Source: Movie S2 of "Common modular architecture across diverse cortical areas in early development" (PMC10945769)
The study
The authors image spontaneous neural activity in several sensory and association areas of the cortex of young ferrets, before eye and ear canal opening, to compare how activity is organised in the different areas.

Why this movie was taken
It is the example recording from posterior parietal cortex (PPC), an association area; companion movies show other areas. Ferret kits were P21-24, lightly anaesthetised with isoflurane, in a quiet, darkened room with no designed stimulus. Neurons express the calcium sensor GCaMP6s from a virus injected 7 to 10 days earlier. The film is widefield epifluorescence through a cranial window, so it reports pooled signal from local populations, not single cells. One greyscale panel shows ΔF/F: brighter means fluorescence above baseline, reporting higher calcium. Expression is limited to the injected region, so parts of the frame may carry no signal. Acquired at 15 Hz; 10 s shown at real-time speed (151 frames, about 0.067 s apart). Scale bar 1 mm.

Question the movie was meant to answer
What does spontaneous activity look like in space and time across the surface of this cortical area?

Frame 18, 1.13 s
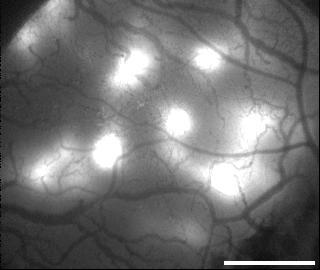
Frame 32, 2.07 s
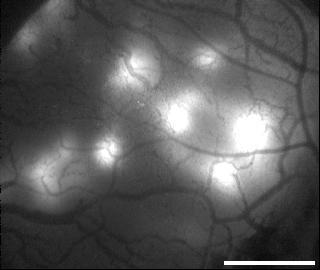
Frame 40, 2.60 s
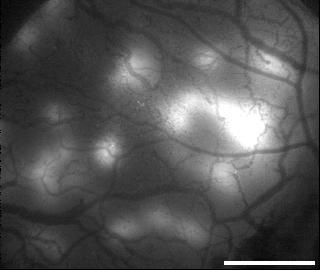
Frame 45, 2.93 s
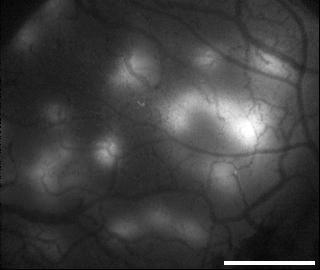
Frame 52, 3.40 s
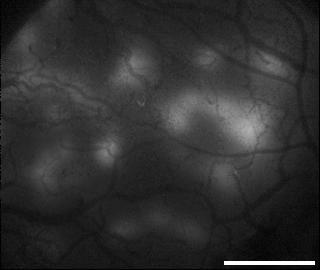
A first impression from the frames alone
Final-event foci are displaced from earlier cores in opposite directions, falling in former gaps. Seen: by my estimate the window-edge focus of the last event lies about 0.25 mm below the earlier window-edge core. The upper-end focus lies about 0.25 mm above the earlier upper-left core, and the middle focus falls about 0.4 mm away in cortex that was dim at 1.13 s. Opposite displacements rule out whole-image drift. The shifts are roughly a third to a half of the module spacing. Inference: the same tissue may support alternative interleaved patterns rather than fixed columns, as expected when local excitation with lateral inhibition can settle into several layouts. Uneven input could do the same, and two events cannot show that this is typical.

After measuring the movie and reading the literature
Same cortex lights up different spots each time
In one young ferret's parietal cortex, the last burst of activity lit spots about a quarter to a third of a millimetre away from those of the first burst, which fits the known habit of this tissue to produce many different spot patterns.

Early cortex produces bursts in which patches a few hundred microns wide light together. Does the last burst in this parietal movie use the same patches as the first? In the upper-left corner it does not: 3 of 3 named foci lie at least 0.24 mm from every earlier core. At the window edge the core sits at (26,36) through the first episode and at (30,61) in the last event, steady to a pixel or less in each. The upper focus shifts the other way. Vessels stay put around both, so different populations fired. Old cores rose by 24-31 grey levels in the last event, the new foci by 70-98. The observation stands, for one event in one animal.

The proposed meaning holds only in part. Needed for 'interleaved layouts' are a negative correlation between the maps and a preferred offset. Neither appeared. The local correlation of the first surge with the last event is +0.14 to +0.17, indistinguishable from rotated surrogates. Random placement of the foci keeps them as far from old cores in 14-31% of trials. The 'gaps' were dimmer earlier, not silent, and the same corner shows a third layout at 3.2 s, a band across the left. With so few foci these tests are weak: partial antiphase is not excluded.

Other movies add counts. Of 37 overlapping event pairs, 10 repeat a layout, five of them within the single PPC episode; 19 fall below zero difference from surrogates, and 5 reach the lower 5% tail where about 2 are expected. That mild excess goes against a reading of pure independence. In V1, three events reuse one set of foci and two others share another. Layout switching is clear in PFC and V1; A1 and S1 have too few pairs.

The paper has most of this already. It reports several networks per area and about ten effective patterns in PPC. Cells in PPC become negatively correlated beyond roughly a quarter of a millimetre, and three PPC events light different neighbouring patches in one small field. Nearby seed points belong to different networks. So the displacement in the movie is what those figures lead one to expect.

The mechanism is untested here. Local excitation with lateral inhibition, giving variable spatial phase, was tested in ferret visual cortex; uneven input recruiting separate fixed columns would look the same in this film.

What is left as new is the measured shift between one pair of events. A history-dependent bias towards earlier gaps would be new, but nothing here favours it, and only the full recordings could test it.

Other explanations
(1) Drift or motion: opposite shifts and zero vessel shift; about 0.01. (2) Saturation, residual glow or baseline subtraction moving the peaks: traces at the old edge and upper sites had decayed to 2-5 grey levels by frame 125, and residue would pull peaks towards old cores; about 0.03. (3) Window edge and vessel shadow shaping the foci: the old edge core abuts the rim, so its true centre may lie outside and its 0.27 mm shift is uncertain; cannot explain the other two foci; about 0.05. (4) Uneven input recruiting separate fixed columns: a mechanism variant, not separable here, untested. (5) Strict two-state antiphase alternation: no negative correlation and a third layout count against it, with low power; about 0.05. (6) Refractoriness of recently active cores: 5-7 s had passed, and 3 V1 events reuse foci at about 2 s and again at about 5-7 s (r 0.62-0.66), so it is not general in V1; untested in PPC; about 0.06.

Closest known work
Nearest: PMC10945769 (source, opened): same area, age and method; several networks, about ten effective patterns, neighbouring patches active in different events. What is left: only the measured displacement for one pair of events. PMC11109213 (opened): ferret cortex before eye opening; uniform optogenetic drive gives modular patterns varying from trial to trial, with 'variable' spatial phase in its schematic; the first reader's mechanism tested directly, but in visual cortex. PMC12160389 (opened): V1, active modules shift within events along repeated motifs; differs in area and timescale. PMC11795307 (opened): same areas at later ages, several networks, rising dimensionality. PMC8654369 (opened): modular inhibitory networks in V1; context only.

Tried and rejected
Drift by vessel registration: none. Anticorrelation over five movies with 300 rotated/shifted surrogates: 19 of 37 pairs below zero-difference, mean z +0.92; 10 of 37 repeat; 5 of 37 in the lower 5% tail, uncorrected (PPC surge vs 2.5 s event -0.28; PFC -0.26, -0.21, -0.37; V1 -0.28). The PPC pair is partly sequential filling inside one episode. The same test finds visible repeats (V1 0.56-0.66, PFC 0.68). Local PPC test with 500 surrogates: no negative correlation; positive control within the final event 0.99. Shift scan: highest value 0.46 at (-36,18..20) px merely puts the old domain on the middle focus; ring average falls smoothly with no peak at half spacing. Random placement of foci: the observed distances are ordinary. Nearest-focus distances in other movies straddle random except V1 repeats at 0.03-0.07 mm. One plotting call failed and was rerun.

